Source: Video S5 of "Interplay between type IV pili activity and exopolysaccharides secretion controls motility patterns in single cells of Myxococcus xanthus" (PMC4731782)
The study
The authors film isolated cells of this rod-shaped soil bacterium on polystyrene under 1% methylcellulose, where movement is driven by type IV pili. They compare three strains differing in secreted exopolysaccharide (EPS): wild-type DK1622, overproducer DK3088 (stk) and EPS-deficient SW504 (ΔdifA).

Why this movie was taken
It is one of six supplementary videos cited with the representative tracked cells. The caption does not name the strain; from the video order it may be SW504, but this is unsure. It is a single grey-scale panel from an inverted microscope (×40 or ×60), with cells dark on a grey background and no fluorescent marker described. Small coloured dots are probably marks from manual tracking of a cell or its poles; their colours are not explained. The methods give one image every 10 s, with recordings of 30–60 min. No clock or scale bar is visible in the supplied frames.

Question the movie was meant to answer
How does an individual cell move over the surface, in speed, direction and orientation of its body, over time?

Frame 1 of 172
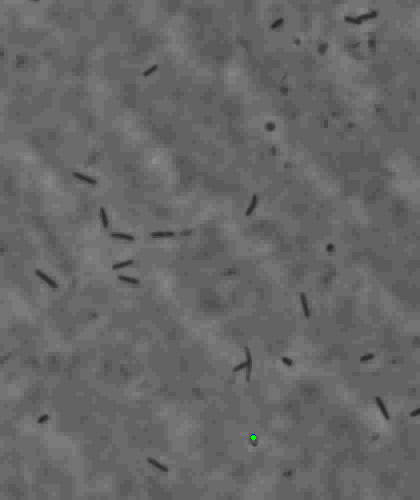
Myxococcus xanthus is a rod-shaped soil bacterium, seen here as isolated cells on polystyrene under viscous methylcellulose, where type IV pili drive the movement. Known from other work, pili assemble at the leading pole, extend, attach and are pulled back in by the ATPase PilT, dragging the cell forward; switching the active pole reverses it. Secreted exopolysaccharide (EPS) can anchor pili and trigger their retraction, and may also help glue the body to the surface. The recording therefore asks how a single cell's speed, heading and body orientation change over time; if this is the EPS-deficient strain, which is uncertain, it tests what pili achieve with little EPS.

Most cells now lie flat and well separated, showing their full rod length at scattered angles, so the population shares no common heading. A few touch, including a branched contact of what are probably two cells. Several cells look much shorter or nearly round, and the tracked cell is among them, its marks almost coinciding. It is probably tilted or standing on one pole, which would project a rod as a spot, though a short or rounded cell could look the same. One frame cannot show which cells are moving or where their pili are active.

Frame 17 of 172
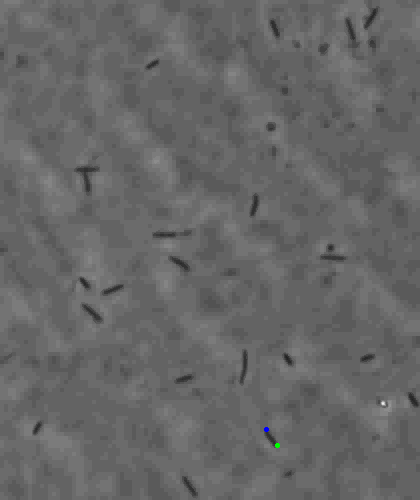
The tracked cell tips from standing to lying within about one frame. By frame 2 its pole marks have separated with a rod between them; by frame 3 the body has flipped about 130° around one nearly fixed pole, and it flips back by frame 4. The projected length then shortens and recovers while the cell swivels with less than about a body length of net travel. This strengthens the upright reading: one pole probably stays attached while pilus pull or weak body adhesion lets the other lift and drop. Cells tethered to polystyrene by one end with the body lifted are known from this assay (PMC3016331). The touching pair near the top similarly shrinks to bright spots, then reappears as rods, and another cell near the right edge is a spot now.

Neighbours travel much farther, some two to three body lengths in roughly 160 s if frames are 10 s apart. They move in different directions beside nearly fixed cells, which argues for pilus retraction rather than flow. One advances along its axis to a round body, then swings beside it, as expected if the pulling direction changes. The branched contact separates, confirming two cells, and another pair meets and parts, so these contacts are brief. The pili themselves are not visible.

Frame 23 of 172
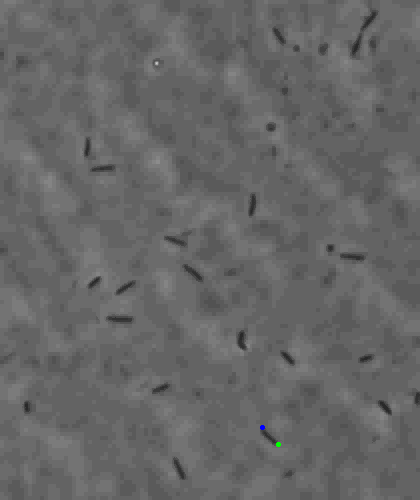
The tracked cell stays nearly in place, its body swivelling slightly and regaining projected length, so one end had probably been tilted and is settling back. Over about 60 s (at 10 s per frame), neighbours go about one body length in different directions, mostly along their long axes, as expected if pili pull from a pole.

Two cells show tipping in opposite directions. Near the upper left, a rod foreshortens until it is a bright spot, presumably upright, while near the right edge a bright spot lies down into a rod. Upright and flat therefore look like reversible states, probably because the body adheres weakly while one pole stays anchored.

The T-shaped pair slides apart: one cell moves over a body length past its partner's end, so contact did not hold them. The unusually long cell, perhaps near division, advances, then its rear bends and its outline shortens to a hook. Its flexible envelope is probably bending as the rear lifts or swings, though where force acts is unseen.

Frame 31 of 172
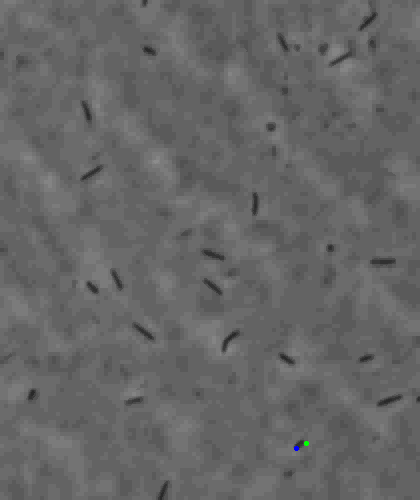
The tracked cell now switches from travelling to pivoting and standing, which fits pilus pulling followed by firm attachment at one pole. It advances just over a body length with one pole leading, mostly in the first 30 s or so. That pole then holds still while the other lifts: the marks almost coincide at frame 29, so the cell is nearly upright, it comes down on the opposite side by frame 30, and it has swung about 100° back by frame 31. Its projected length is then about half, so it is probably still tilted around the anchored pole. This supports the one-pole attachment proposed earlier, though whether pili, EPS or other adhesion holds it is unseen.

Neighbours differ in mode: two near the centre and right glide about one to two body lengths, another on the left turns progressively by roughly 90°, and the end-to-end pair at the upper right parts as one cell swings away. The upright cell at the upper left tips partly over, stands again and re-tips within tens of seconds. The long cell flexes repeatedly with little net travel, consistent with one end lifting.

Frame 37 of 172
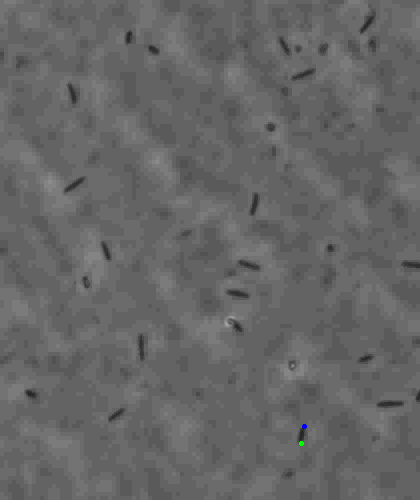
The tracked cell is still tethered by one pole, and its free pole swings back and forth instead of circling steadily. Over about 60 s (at 10 s per frame) one marked end barely moves while the other swings about 80°, returns, then lengthens in projection as the body settles. The marks coincide at frame 36, so the cell is upright, and by frame 37 it has tipped down roughly 100° from its last flat heading. Such irregular jumps probably reflect intermittent pilus pulls on a weakly adhering body; thermal swivelling could contribute, though viscous methylcellulose should damp it.

Standing can be abrupt: the rod just above it keeps its outline through frame 36, then becomes a small ring with a bright halo. The hooked long cell's rear shrinks into a bright curl beside a dark front, supporting a raised rear and attached front. Meanwhile several neighbours glide one to two body lengths in different directions, so the same population includes both tethered and travelling cells.

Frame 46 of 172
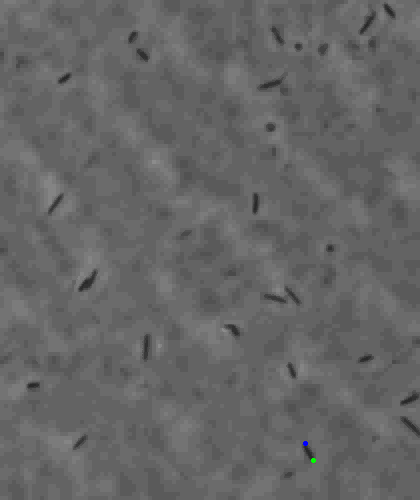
The tracked cell alternates between travel and pivoting, so its pole attachment is repeatedly released and remade. The lower marked pole leads a short advance to frame 39, then stays almost fixed through frame 43 while the trailing pole swings roughly 40° or more and back. The leading pole then moves on by about half a body length by frame 45, and the rear follows. This stop-and-go pattern fits pilus pulling at one pole with intermittent adhesion; pauses could reflect pili that failed to attach or retract. No pole switch is evident.

The upright cell above it has lain down by frame 39 and then turns progressively in place, so it too probably remains anchored. The hooked cell keeps curling without getting far.

Elsewhere, two central rods travel about one and a half to over two body lengths and converge, while a left-hand rod turns and comes to lie against a shorter cell. Pilus attachment to a neighbour's surface could cause such approaches, but chance encounters fit equally well.

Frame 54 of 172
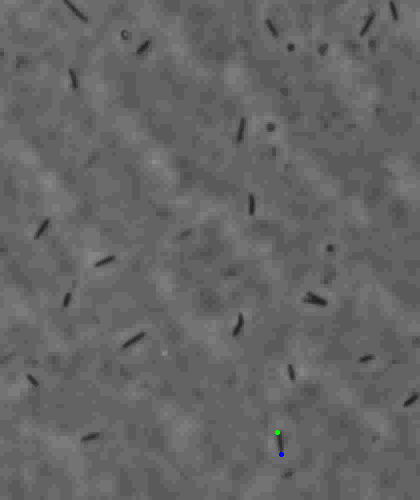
The tracked cell now makes a smooth U-turn without swapping ends. From frame 47 one pole leads a curved path of a little over two body lengths while the other follows, and the body turns by about 155° by frame 54. Pilus pulls toward successive off-axis attachment points at the same pole probably steered it. The leader is the pole that was uppermost at frame 46, whereas the lower pole led the previous advance, so this probably reflects a polarity switch at the start; passive release and swivelling remains possible.

The hooked cell's raised part becomes a bright ring beside a dark end at frame 51, then lies down as a gently curved rod by frame 54, so its lifting is reversible. An upper-left cell has stood up into a ring.

Contacts stay transient: the left-hand pair separates after frame 49, while the two converging central rods align end to end and then slide side by side. A rod above them turns and travels about two body lengths as other cells stay put, which argues against bulk flow.

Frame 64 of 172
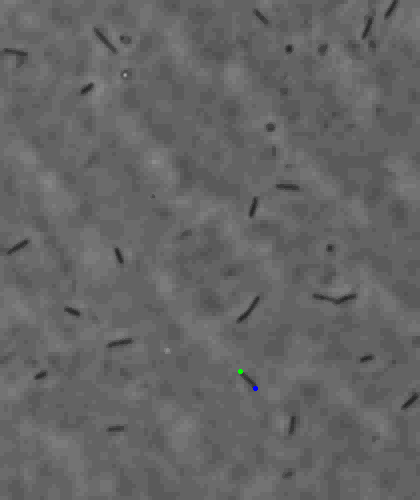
The tracked cell pauses, pivots, then makes its longest run so far, probably after another polarity switch. Until frame 57 one pole stays nearly fixed while the other swings about 45°. That held pole then leads the cell roughly three body lengths by frame 64. It had apparently trailed during the U-turn, so pilus activity probably moved back to it during the pause. The run starts at an angle to the body axis, and the body repeatedly reorients, as expected if successive pilus pulls point in different directions.

A neighbouring rod passes it in the opposite direction, moving over two body lengths, which argues strongly against flow. Another glides up to a central cell, then turns by roughly a right angle and moves off. The paired rods on the right slide along each other into a bent end-to-end contact, still touching.

The long cell bends both ways, foreshortens and straightens almost in place, so its bending is flexible rather than a fixed shape. At the upper left, one rod travels, then stands into a bright-centred spot.

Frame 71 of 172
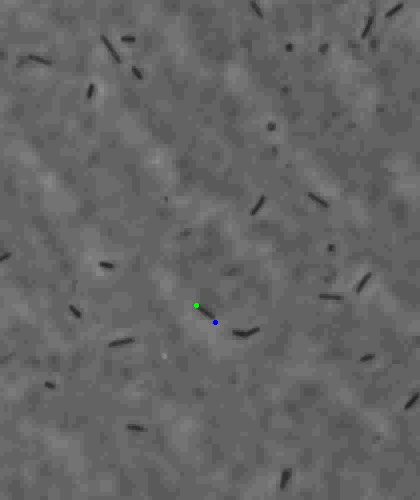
The tracked cell continues its run without a polarity switch, so pilus pulling at one pole is probably sustained and the rear is not holding it back. The same pole leads a path of about three more body lengths, roughly half a body length per frame throughout. The body first swings into line with its travel, then, after frame 67, turns to the other side as the heading bends. Later pulls were probably off-axis, with the trailing body following.

The long cell bends and swings until one end lies near the runner's rear at frame 69, but then stays behind as the runner leaves; this gives no sign of towing.

Two upright cells at the upper left lie down by frame 66 and remain flat, again showing reversible tipping. The end-to-end pair separates between frames 67 and 69. Below the runner, another rod travels over two body lengths in the opposite general direction, up to a round body, while a left-hand short rod swivels almost in place. Travel and tethering thus still coexist.

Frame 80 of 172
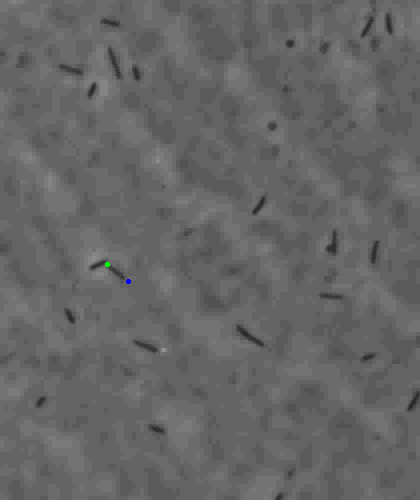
The tracked cell extends its run by nearly four body lengths with the same pole leading, so pilus pulling has probably stayed at that pole since about frame 57. It moves at a fairly even pace, near half a body length per frame, while its heading bends twice. The body swings through about 45° as the path flattens (frames 73 to 77), then swings back by frame 79 as the cell turns toward a nearly stationary rod. By frame 80 its leading pole touches that rod's end. Pili gripping the neighbour could explain the final turn, but chance cannot be excluded.

Two left-hand cells each foreshorten to a ring, one at frame 75 and the other at 77, and lie flat again within two frames, so standing can last only about 10–30 s. On the right, a rod travels about two body lengths to a round body, turns, and stays against it through frame 80, suggesting adhesion or stalled pulling. Several rods move opposite to the tracked cell, while the long cell straightens almost in place.

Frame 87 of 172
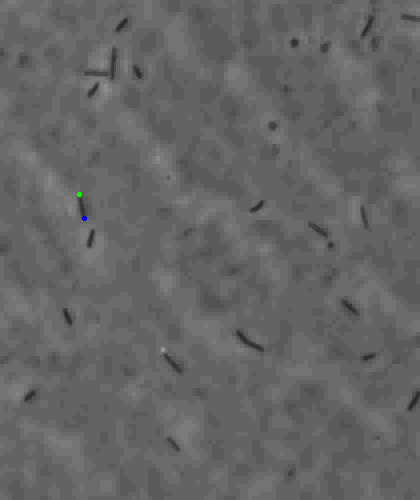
The tracked cell climbs past the rod it had just met and keeps running without a polarity switch, so pilus pulling at the same pole overcomes the contact. It slows slightly while crossing the rod's end (frames 80 to 83), then speeds up, covering about three body lengths overall as its heading steepens.

The contacted rod, previously nearly stationary, swings through about 60° and shifts about one and a half of its own lengths in the runner's direction. The two are end to end at frame 85; a gap then opens, yet the rod still follows a little. Friction, sticky surface material or pili bridging the cells probably dragged it, though its own pili could have pulled it along.

The rod beside the round body swings about 60–70° with one end still near it, suggesting a local tether. At the lower left, a short rod shrinks nearly to a spot, then lies down and swivels. Other rods travel in the opposite direction, while the long cell only flexes in place.

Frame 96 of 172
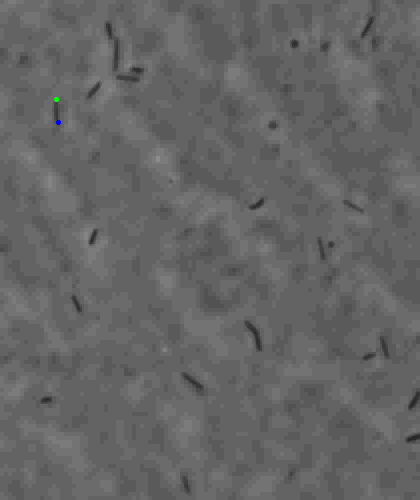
The tracked cell adds about four body lengths to its run with the same pole leading, so pilus activity has probably stayed at that pole. Its body swings roughly 25–30° away from the path and back (frames 87 to 93) as the pace dips slightly, which fits an off-axis pull followed by the rear falling into line.

The rod it displaced now stays put, swivelling only slightly. Having been still both before and after the encounter, it was more likely dragged by contact than moved by its own pili.

In the upper-left group, one rod slides across the end of its partner and emerges on the other side, more than a body length on. A short neighbour swings almost parallel to it, perhaps through contact or pilus pulling. The rod beside the round body turns and moves past it, so any tether was reversible. Others travel about two body lengths opposite to the tracked cell, while the long cell straightens and bends again with little net travel.

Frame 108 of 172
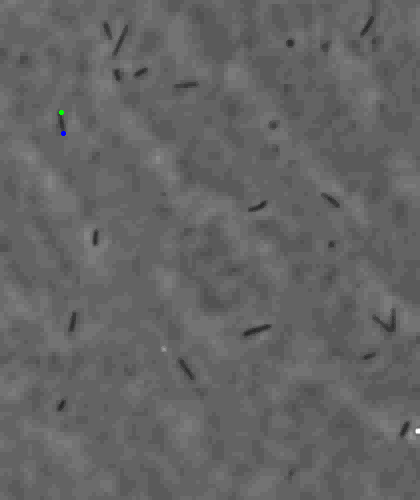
The tracked cell ends its long run and reverses, the clearest sign yet of a pole switch, with pilus pulling probably moving to the old rear pole. The same pole leads it almost another body length by frame 98. It then creeps forward only slightly until frame 104, about 60 s at 10 s per frame, before backing away with the former rear leading. It covers about one and a half body lengths by frame 108, near its earlier pace. The body turns only about 20–25°, so this is no U-turn. The pause may be the time needed to rebuild pilus machinery at the other pole, though failed pilus attachment would look similar.

The rod freed from the round body travels about four body lengths on a curved path, meets a pivoting rod at frame 106 and forms a V with it. A right-edge cell foreshortens to a ring, then a bright spot, presumably standing. The long cell swings widely and straightens, still with little net travel.

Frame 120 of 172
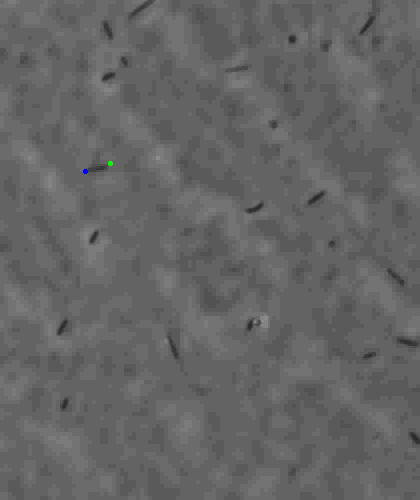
The pole switch holds: the former rear leads a further two and a half body lengths or so by frame 116, so pilus pulling was probably re-established there. The run slows, however, from about half a body length per frame to about a quarter after frame 112, as if productive pulls became rarer or adhesion stronger. After frame 116 the advance stops and both poles swing, turning the body about 80° by frame 120 while its centre drifts roughly half a body length back toward the other pole. That pole may be pulling again, but release and swivelling would look similar.

The long cell shows the most dramatic lifting: it folds into a hook at frame 112, a bright spot at 113, a V at 114 and a compact ring at 116, then repeatedly shows a ring beside a dark end. Most of its body probably rises while one part stays attached.

The V-shaped pair parts by frame 112, one rod withdrawing about two body lengths. Two short cells touch repeatedly from frame 113, one of them standing at frames 115, 117 and 118, and both lie apart by frame 120, so contact again proves transient.

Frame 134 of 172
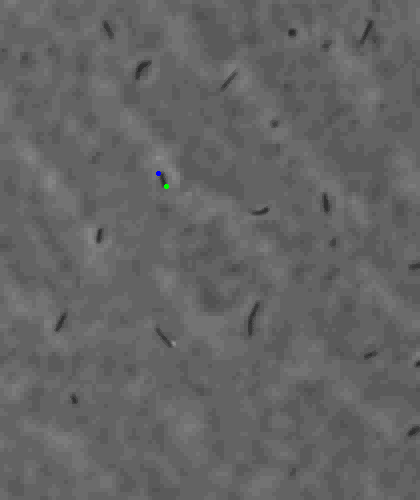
The tracked cell resumes travel and then becomes tethered, supporting a second polarity switch: it continues in the direction of the drift seen just before frame 120, with pilus pulling probably back at the earlier leading pole. One pole leads about two and a half body lengths, fastest from frames 123 to 128 at roughly 0.4 of a body length per frame. The path bends and the body follows. By frame 129 that pole has nearly stopped, while the trailing pole swings about 20° more around it. Projected length has fallen by over a third, so the rear is probably lifting around an anchored leading pole.

The long cell unfolds from its ring through a hook to a gently curved rod by frame 129, so even this extreme lifting was reversible. A right-hand rod stands as a ring or spot from frame 127 to 131, then lies down by 133 on a heading turned some 60–70°; standing thus lets a cell reorient without travelling.

The two short upper-left cells meet again by frame 122 and apparently stay in contact, shifting together through V- and hook-shaped arrangements. Surface adhesion or mutual pilus pulling could hold them.

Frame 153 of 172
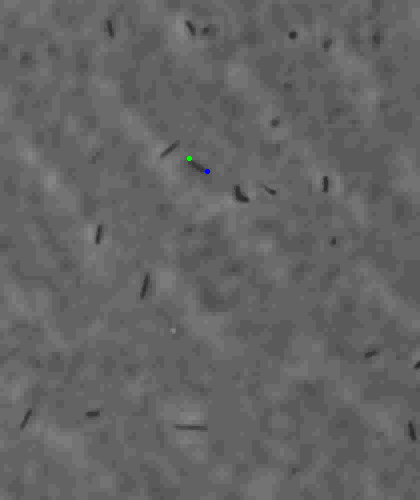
The tracked cell swaps which end is held, supporting repeated release and reattachment at its poles. Through frame 140 one pole stays nearly fixed while the other swings roughly 90° and the projected length recovers, so the raised end has probably come down. The swinging pole then leads about one body length by frame 143 and becomes the new pivot: the rear swings about 60° around it by frame 153. Pili probably became active at that pole before it stuck, but passive release could explain the swing.

The long cell, which until now mostly flexed in place, travels about three of its own lengths from frame 134 to 150, quickening after 137 and straightening. Greater length therefore does not prevent sustained pulling. By frame 153 it folds into an L, probably because its leading end stopped or part of it lifted.

The two short upper cells separate by frame 140 but lie close again by 153, so adhesion between them is reversible. Another rod travels about four body lengths past the tracked cell's rear without dragging it.

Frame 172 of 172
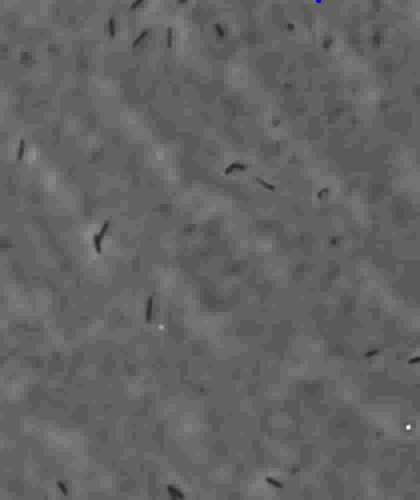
The tracked cell breaks its tether and sets off on another long run, its longest since the one that ended near frame 98, showing that one-pole attachment is a reversible pause. Between frames 153 and 156 the body swings about 90° as the formerly swinging pole moves off and the held one follows. The same pole then leads about nine body lengths in all, with only modest bends, until the cell leaves the field at frame 172. It is the pole that led the earlier long run, so pilus activity has probably returned to it. The pace stays near half a body length per frame, as in earlier runs, so pilus pulling is probably similar between runs, and adhesion and heading are what vary.

A neighbour travels about four lengths the opposite way and joins a nearly stationary rod in a branched contact. At the lower left, a short cell touched by a passing rod sets off behind it, but keeps moving after a gap opens, so its own pili probably drive it rather than drag.

The long cell compacts, stands as a bright-centred ring at frame 166, and lies flat again by 169. A right-hand rod also stands by 163, so tipping continues to the end.

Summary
*Myxococcus xanthus* cells probably move here by pulling with pili at one pole and intermittently sticking to the surface. At 10 s per frame, the movie lasts about 28 min. The tracked cell mainly stood, tipped and pivoted around a held pole, with short advances, until frame 46 (about 7.5 min). It made a U-turn at frames 47–54, then pivoted and ran some 17 body lengths with one pole leading (frames 57–98, about 9–16 min), its longest run. After creeping for roughly 60 s, it backed away with its former rear leading from frame 104. It resumed travel with the earlier leading pole ahead after frame 120, was tethered again from about frame 129, swapped which end was held near 140–143, and broke free at 153–156. The last run covered about nine lengths to frame 172, led by the same pole as the long run. Neighbours travelled in opposing directions beside fixed cells, so bulk flow cannot explain the movement. Pili, EPS and polarity proteins were not visible.

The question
The movie answers this partly. A single cell alternates runs with tethered pivoting. During most runs it covers near half a body length per 10 s, slowing to about a quarter after frame 112. Direction persists for minutes (57–98), bends as the body swings off-axis (71–80), or reverses with little body rotation (104–108). The body lies along its path in many runs, but pivots around one pole (28–31, 129–153) and stands (frames 1, 29, 36). Without a scale bar, absolute speed is unknown. In other work on this surface, pilin bound polystyrene directly and EPS-deficient cells still moved by pili, generally faster than wild type (PMC3016331). With no certain strain identity, comparison strain or pilus label, the roles of EPS and pili remain untested here.

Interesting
First, cells stand and lie down reversibly, sometimes within 10–30 s (frames 75–79), and one lay down on a heading turned 60–70° after about 50 s upright (127–133). Standing may let cells reorient without travelling. The tipping is fairly certain, its function a guess. Three-dimensional imaging of pilus-less, PilT-less and EPS mutants would test it.

Second, the tracked cell displaced a nearly stationary rod by about one and a half of that rod's lengths (80–87), after which the rod stayed put. Contact dragging is likely; whether pili, EPS or friction couples them is unknown. Mixing labelled wild-type cells with pilus-less or EPS-deficient partners could separate these.

Third, an unusually long cell folded into a ring, straightened (112–129), then travelled three lengths (134–150). The folding is clear. Possibly one end stays attached while the rest lifts, or both poles pull against each other; it may be near division. Labelled pili and a division marker, or filamentous cells made by blocking division, would test this.

